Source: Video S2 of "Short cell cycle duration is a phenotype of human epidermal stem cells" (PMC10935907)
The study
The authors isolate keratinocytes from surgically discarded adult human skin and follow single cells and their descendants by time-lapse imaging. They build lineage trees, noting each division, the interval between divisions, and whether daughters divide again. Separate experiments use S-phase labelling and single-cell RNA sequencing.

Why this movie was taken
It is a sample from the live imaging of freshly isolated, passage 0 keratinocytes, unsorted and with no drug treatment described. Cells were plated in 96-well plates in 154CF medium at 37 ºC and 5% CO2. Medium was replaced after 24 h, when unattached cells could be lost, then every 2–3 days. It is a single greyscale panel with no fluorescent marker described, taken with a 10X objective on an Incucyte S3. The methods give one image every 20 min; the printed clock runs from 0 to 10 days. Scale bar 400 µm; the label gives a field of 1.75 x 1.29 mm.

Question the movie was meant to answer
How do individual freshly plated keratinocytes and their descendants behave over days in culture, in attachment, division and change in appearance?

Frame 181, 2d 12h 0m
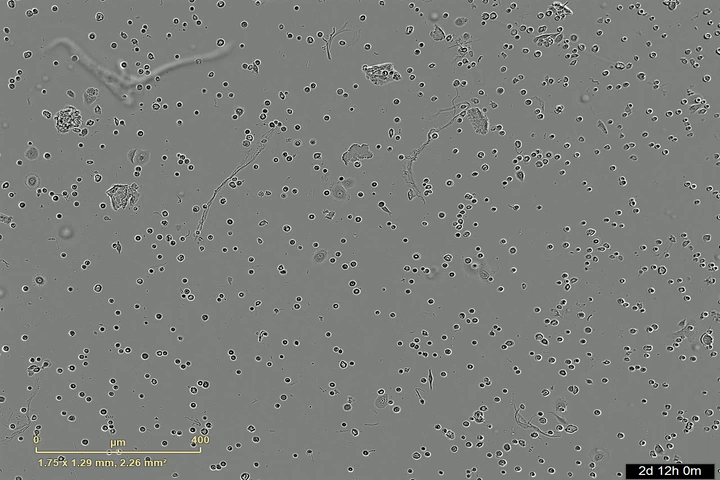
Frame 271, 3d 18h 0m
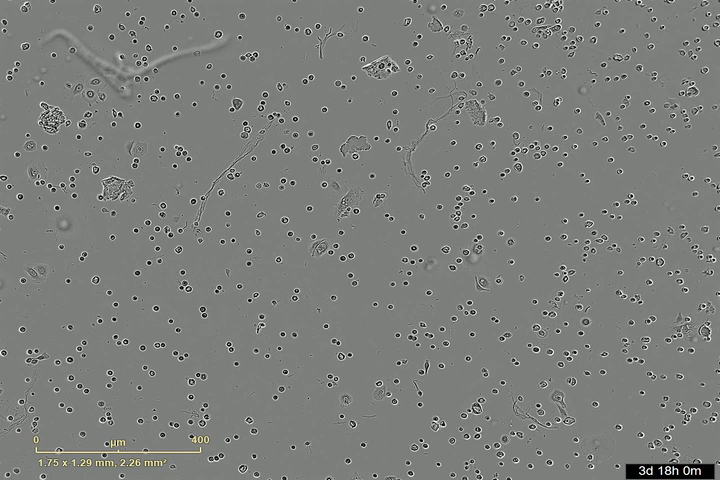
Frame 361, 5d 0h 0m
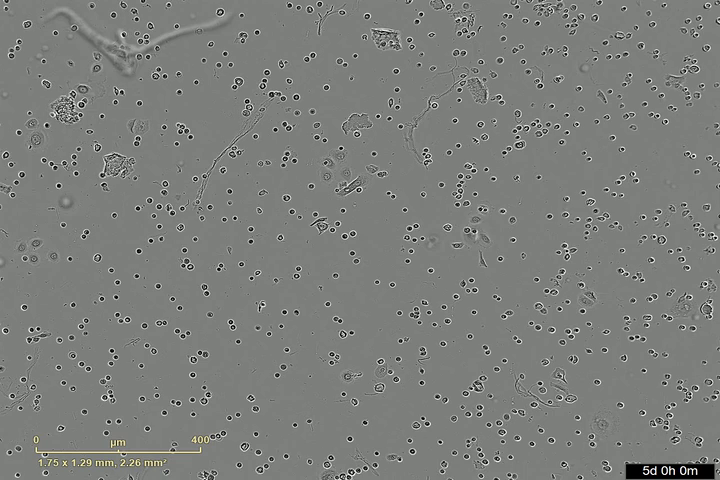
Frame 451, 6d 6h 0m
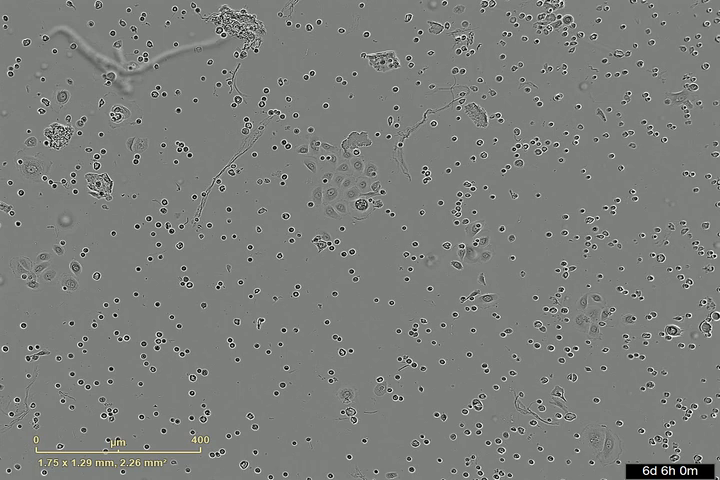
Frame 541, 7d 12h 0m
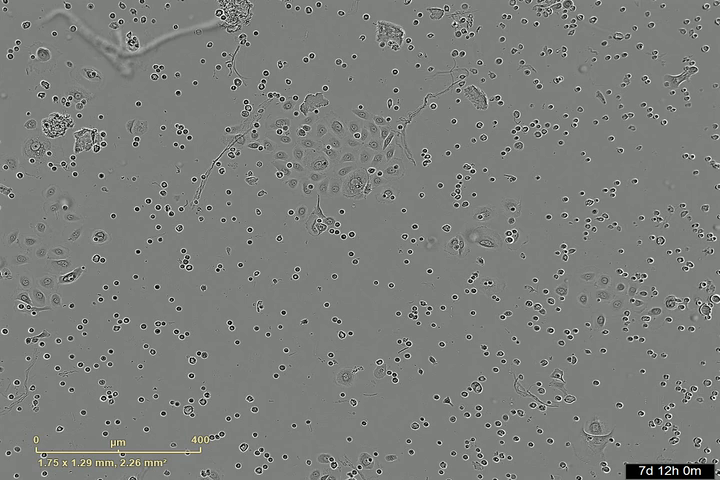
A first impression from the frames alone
The first founder to divide does not build the large colony; a founder that starts about 34 h later does. Seen: the cell beside the cluster divides first (about 2d 9h) and its sisters divide again about 19 h later. The family then reaches only five or six cells, thins out, and the area later holds a few broad or granular cells. The mid-field founder first divides at about 3d 19h with a similar early cycle of 17-19 h, yet its colony reaches roughly 200-250 cells. Inference: neither early re-entry into the cycle nor early cycle speed predicts clone size here. The difference may lie in how long descendants keep cycling, as in holoclone-like versus abortive clones. Dispersal, hiding beneath the strand, contact with debris and late mixing of families are alternatives.

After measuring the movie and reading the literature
A fast-starting skin cell founds a tiny family
Among three skin-cell founders timed in one dish, the earliest to divide cycled quickly once and then stalled at four cells, while one that first divided 34 hours later, with an equally short first cycle, built a colony of about 200-250.

What cannot be tested here comes first: why the small family stopped. There is no differentiation or death marker, and only 3 of at least 5 families in one field could be timed.

Freshly plated human keratinocytes mostly stay round; a few spread and found families. After registering the movie I followed the two families named and added a third.

The founder beside the dead-cell clump is two cells at 57.3 h. Both daughters divide together at 76-77 h, a cycle of about 19 h. The family then falters. One of four daughters is no longer recognisable by f233. One of the three visible divides at f313, about 27 h after birth. That leaves four; the 'five or six' reported includes a bystander present from the start. From f313 to about f600 I saw no further completed division, though late sampling was every 80 min. One large cell rounded at 8d 12h and re-spread without visible daughters.

The mid-field founder first divided at 91.3 h, again after 17-19 h, then after roughly 13-18 h. It held about 42 cells at 7d 12h and an estimated 200-250 at day 10. The observation stands, with family size corrected.

The left-edge founder divided at 71 h; its daughters waited 44.7 h, then sped up to 22-27 h and reached 40-50 cells.

So 1 of 3 founders was fast yet small, 1 slow yet growing, 1 fast and large. The simplest reading is the paper's own split into differentiating and expanding colonies, where persistence of dividing daughters already separates the trees across 65 colonies. The paper stresses that short early cycles predict expansion. The small family is an exception, but lies within the spread of Fig 3F. Fig 1A appears to mark the mid-field colony from this movie, not the small family. In Fig S1 the expanding tree starts before the differentiating ones, opposite to this pair.

Measurements against my reading: a lost daughter, dark-body contact from about f317, and the late rounding. Local harm from fibre or debris therefore stays open. Dispersal is unlikely because four cells can still be picked out at f381 and f481. 'Early speed does not predict clone size' is not established. Video S1 offers no matched pair, and Fig 2 was read only through its legend and text. A test needs first-division time and second-cycle length for every founder in many wells. Overall: a real, ordinary exception of a known kind.

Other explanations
1. Local damage or debris (about 0.2): the founder lies by a dead-cell clump and a fibre; a dark body touches one cell from about f317 and refractile debris is heavy from about f365. For: timing close to the stop. Against: the lengthened third round (f231-f313) precedes the visible contact, and the mid-field colony grew beside a debris-laden granular cell. Not excluded.

2. Dispersal or hiding under the strand (about 0.07): one cell spends hours under it and one daughter was lost at f233. Against: four family cells can still be picked out around f381 and f481, and no expanding group emerges.

3. Chance stopping of equivalent progenitors (about 0.15, overlapping with the main reading): one stopped family cannot separate chance from commitment.

4. Mis-tracking or movie artefact (<0.03): registered frames show each early rounding and daughter pair; printed clock agrees with 20 min per file frame.

5. Mixed origin of the large colony (minor): neighbours merge late, but about 42 cells were counted at 7d 12h while the main island was distinct.

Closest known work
Nearest, opened: PMC10935907 (the source). Same cells and same expanding/differentiating split, including fraction of dividing daughters. Left as new: one timed fast-start/early-stop family in the published expanding-colony movie, beside a slow-start family that grew; individual exceptions only.

PMC6904747 (opened at passages): keratinocyte stem-cell colonies recognised by collective locomotion speed, linked with long-term proliferative capacity; passages read do not test first-division time.

PMC5121331 (opened at passages): T-cell families stop dividing in the same or adjacent generation, and differences between clones give burst size. Same logic, different cell type.

PMC8097075 (abstract seen only): human keratinocyte clonal types along a continuum; no live lineage timing in the abstract.

Barrandon and Green, and Nanba's live imaging, are known here only through the source paper. A search for Roshan et al. did not return it.

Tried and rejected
Whether the mid-field founder and the adjacent granular cell are sisters from a hidden earlier division: rejected; traced to separate round cells at f21-f81.
Automatic search for mitoses before f171: unusable, 809 hits.
Automatic live/dead separation: poor; counts are ranges set against a count by eye.
Right-hand colony timing: overlapping cells and debris hide its first division, so it is left out.
Not run: regression across founders (too few), markers (none), full tracking of the large colony.

